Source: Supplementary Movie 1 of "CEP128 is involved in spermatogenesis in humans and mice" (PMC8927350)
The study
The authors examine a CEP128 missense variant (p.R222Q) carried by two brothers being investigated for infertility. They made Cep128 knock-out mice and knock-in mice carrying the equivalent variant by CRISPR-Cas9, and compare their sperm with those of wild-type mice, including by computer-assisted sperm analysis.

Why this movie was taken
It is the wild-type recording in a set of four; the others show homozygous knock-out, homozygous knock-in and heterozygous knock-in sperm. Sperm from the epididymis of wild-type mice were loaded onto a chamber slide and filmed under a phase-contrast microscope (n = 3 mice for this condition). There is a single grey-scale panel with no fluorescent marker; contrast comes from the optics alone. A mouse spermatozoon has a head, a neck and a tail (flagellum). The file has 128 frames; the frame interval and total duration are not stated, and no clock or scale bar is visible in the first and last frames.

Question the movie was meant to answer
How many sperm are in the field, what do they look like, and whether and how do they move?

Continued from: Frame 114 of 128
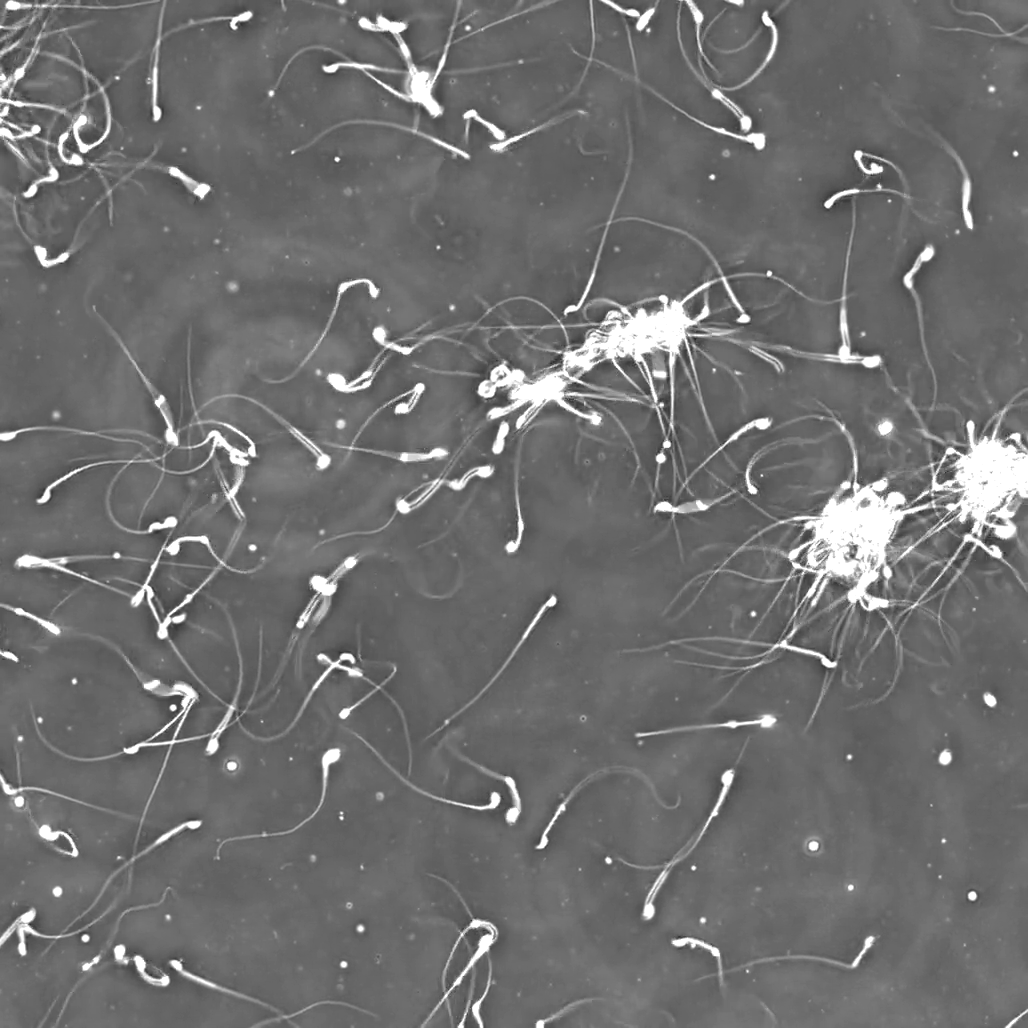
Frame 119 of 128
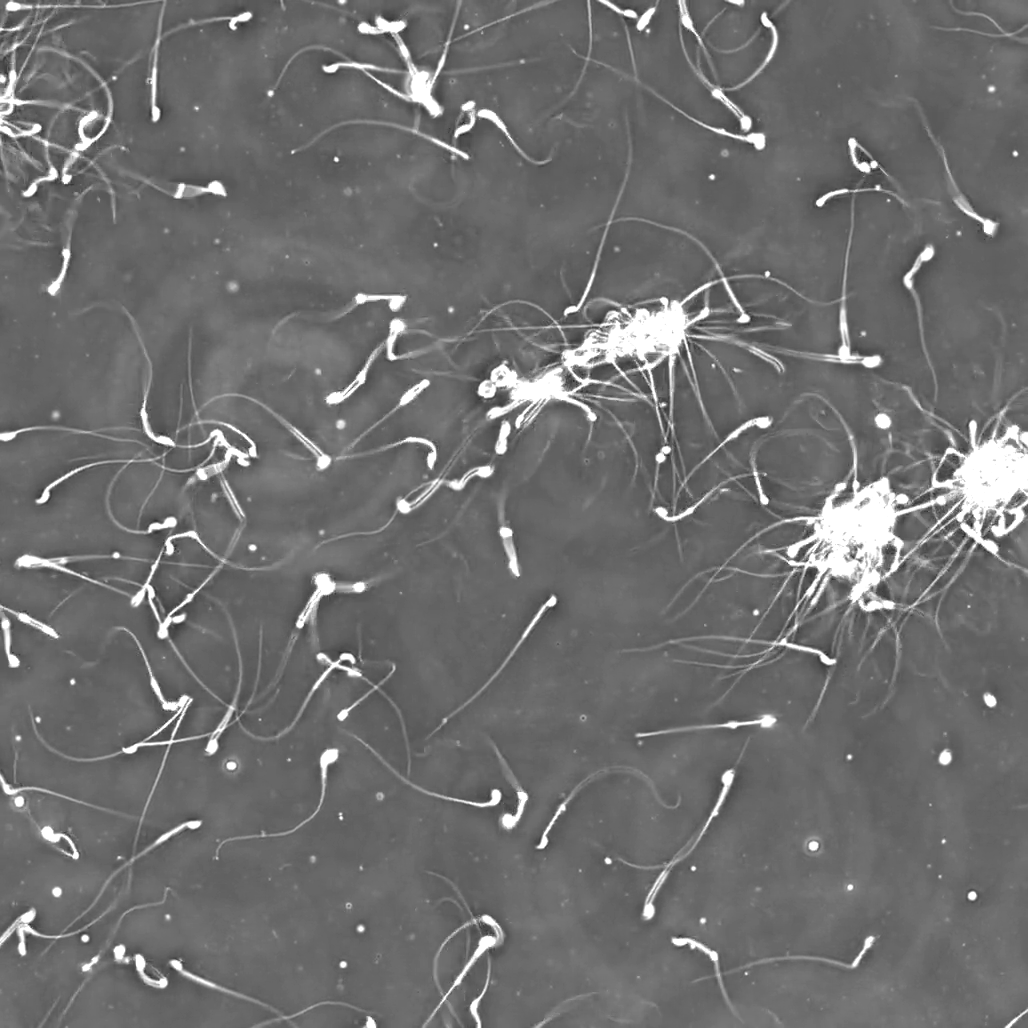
Motile sperm keep making travelling bends, and contacts now slow two of them. The sperm above the central cluster meets its folded neighbour: its tail swings from one side to the other while the head gains little, and the neighbour's head arm swings round with the fold kept. That arm was already swinging before contact, so the neighbour's own beat, at least as much as a push, can explain its turn.

At the left, the sperm that had reached a stationary folded cell gains no more ground for now. Its midpiece swings round through a smeared stroke while its head stays beside that cell, as if thrust became pivoting.

Free swimmers are not slowed in this way. Left of the central cluster, an arched sperm moves head-first by more than one head length while its whole visible tail sweeps sideways. A straight one nearby bends gradually into a hook. Beyond the upper-left cluster, a sperm straightens and extends outward by one to two head lengths. The central and right-hand clusters and several straight cells stay fixed.

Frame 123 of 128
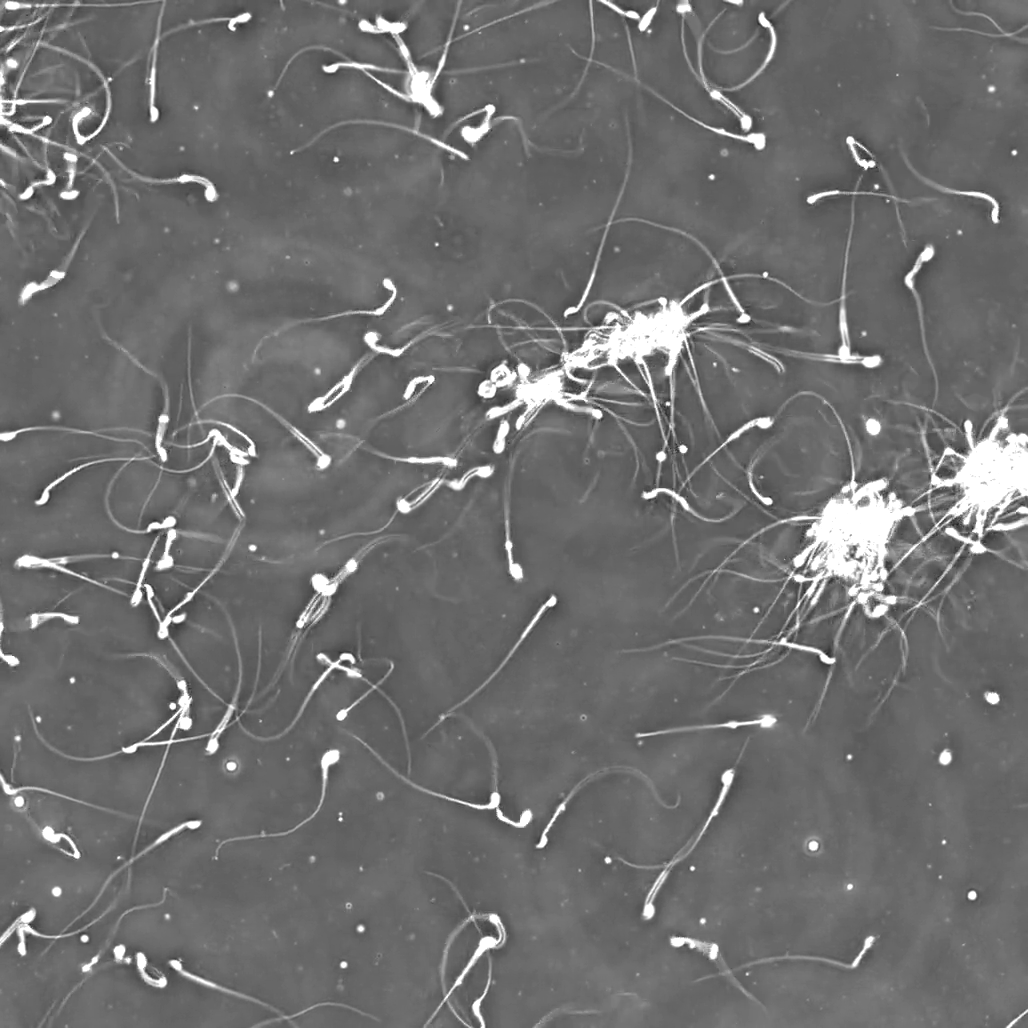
The motile sperm keep switching bend direction, each on its own schedule, and one makes a short but steady advance. Left of the central cluster, this cell's head moves outward, gaining just over one head length, and its midpiece comes along; it had shared its head-to-head group with a neighbour and now swims away from it. That neighbour's head swings from up to sideways. The nearby sperm that had bent into a hook releases it in a quick, smeared stroke and ends almost straight, the return half of its beat; dynein probably became active on the opposite side of the axoneme.

Contact hinders travel without ending it. The sperm against the folded cell at the left swings its midpiece and tail through a wide angle, then its head slips about one head length past that cell, so it is not firmly stuck. Low in the field, another throws its head to the opposite side, and the upper-right cell arches into a new hook. The central and right-hand clusters and the isolated straight cells remain fixed.

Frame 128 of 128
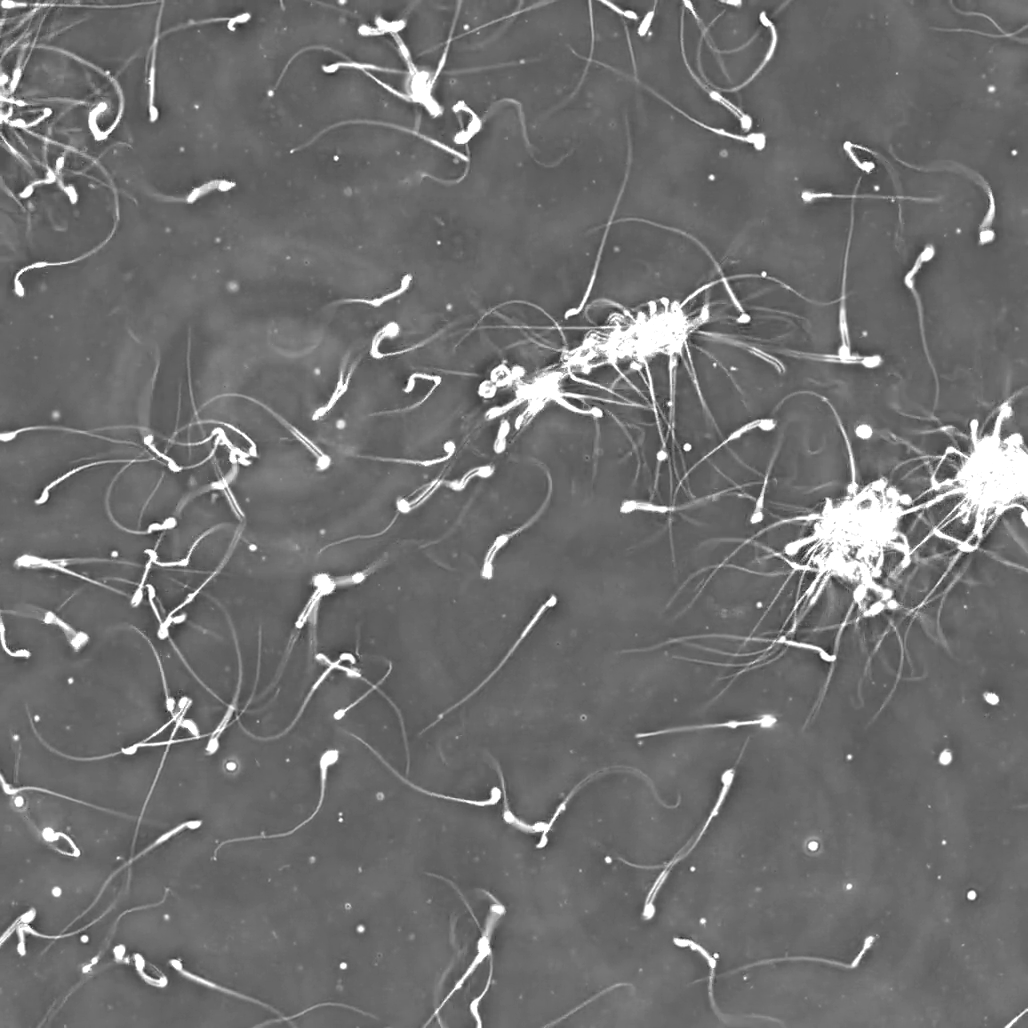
The motile sperm are still passing bends from front to back at the last frame, so dynein-driven beating has not visibly run down. Below the central cluster, the sperm that swam out of it throws its head and midpiece sideways in a smeared stroke of about two frames, and the head points down again as the curve settles into the tail, another backward-travelling wave with little net advance in so short a time. Beyond the upper-left cluster, a sperm straightens from its downward hook, flips through a blur and recurves upward, about one head length farther out. The upper-right cell opens and re-hooks.

Low in the field, the sperm that had turned round gains about a head length, its midpiece following, until its head meets a stationary neighbour's. The central and right-hand clusters and several lone straight cells remain fixed.

This wild-type baseline is therefore mixed but clearly motile: about twenty sperm progress over many head lengths, others are clumped or hindered by contact, and many are apparently immotile. The frames give distance per beat, roughly one head length, but no real speeds.

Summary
Each wild-type sperm carries its nucleus on a flagellum, whose dynein motors, as known from other work, slide microtubule doublets to make travelling bends. Only frame numbers give times here. At frame 1, dozens of separate sperm surround head-packed clusters, and from the first frames many swim. One beat takes about 8-11 frames, and each carries a swimmer forward by roughly one head length, with small recoil steps inside the beat; between widely spaced frames this can look like swinging in place. Progress continues to frame 128. One sperm crosses above the central cluster for about 22 head lengths, one enters at the upper right and covers about 16, and one leaves the upper-left cluster (about frames 22-28) and covers about 15. Midpieces and visible tails follow, so these cells are not tethered. Other sperm leave the central and upper-left clusters, and one joins the right-hand group by frame 15. Contacts slow some swimmers (frames 110-128), but several slip past. The central and right-hand cluster cores and many separate sperm stay fixed.

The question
The movie answers most of this. I estimate 50-70 separate sperm per frame, plus clusters too crowded to count. Most traceable cells have a head, thicker midpiece and long tail; some are sharply folded at the end of the midpiece. About twenty sperm progress through the field over roughly 4 to 22 head lengths, including two folded ones that move fold-first. The rest are in clusters, beat with little travel, or look immotile. Real speed, beat frequency and a motile percentage cannot be given. Mouse sperm elsewhere beat at about 6-9 Hz (PMC4354980, PMC8159377), so the clip probably spans only a second or two. In the companion recordings, heterozygous sperm also leave long swimming tracks, while the homozygous knock-out and knock-in fields are nearly still apart from occasional beating cells. Sperm density and unknown frame rates limit a numerical comparison.

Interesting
1. Sperm leave and join cluster edges, and two leave the central cluster with their heads together (frames 37-98) before the group separates. Clusters may be loose associations that active beating can break. I am confident of the departures, not of what binds the heads. Mouse sperm loosely attached in twos and threes have been described (PMC4354980). Following diluted and undiluted samples for longer would test this.

2. Some sperm stay folded at the end of the midpiece throughout, yet beat and creep forward. That site is where the annulus joins midpiece to principal piece, and mutants lacking a normal annulus form hairpins there (PMC11648301). In wild type the cause could instead be swelling, a retained cytoplasmic droplet or handling. I am confident of the persistence, not the cause. Varying osmolarity and imaging droplets and annulus markers would help.

3. One sperm low in the field curls back on its path and passes its neighbour again (frames 69-119). Strongly one-sided bending without rolling could do this, as could contact with the neighbour. I am fairly sure of the turn, much less of the mechanism. High-speed imaging of head orientation, with altered external calcium, could separate these.

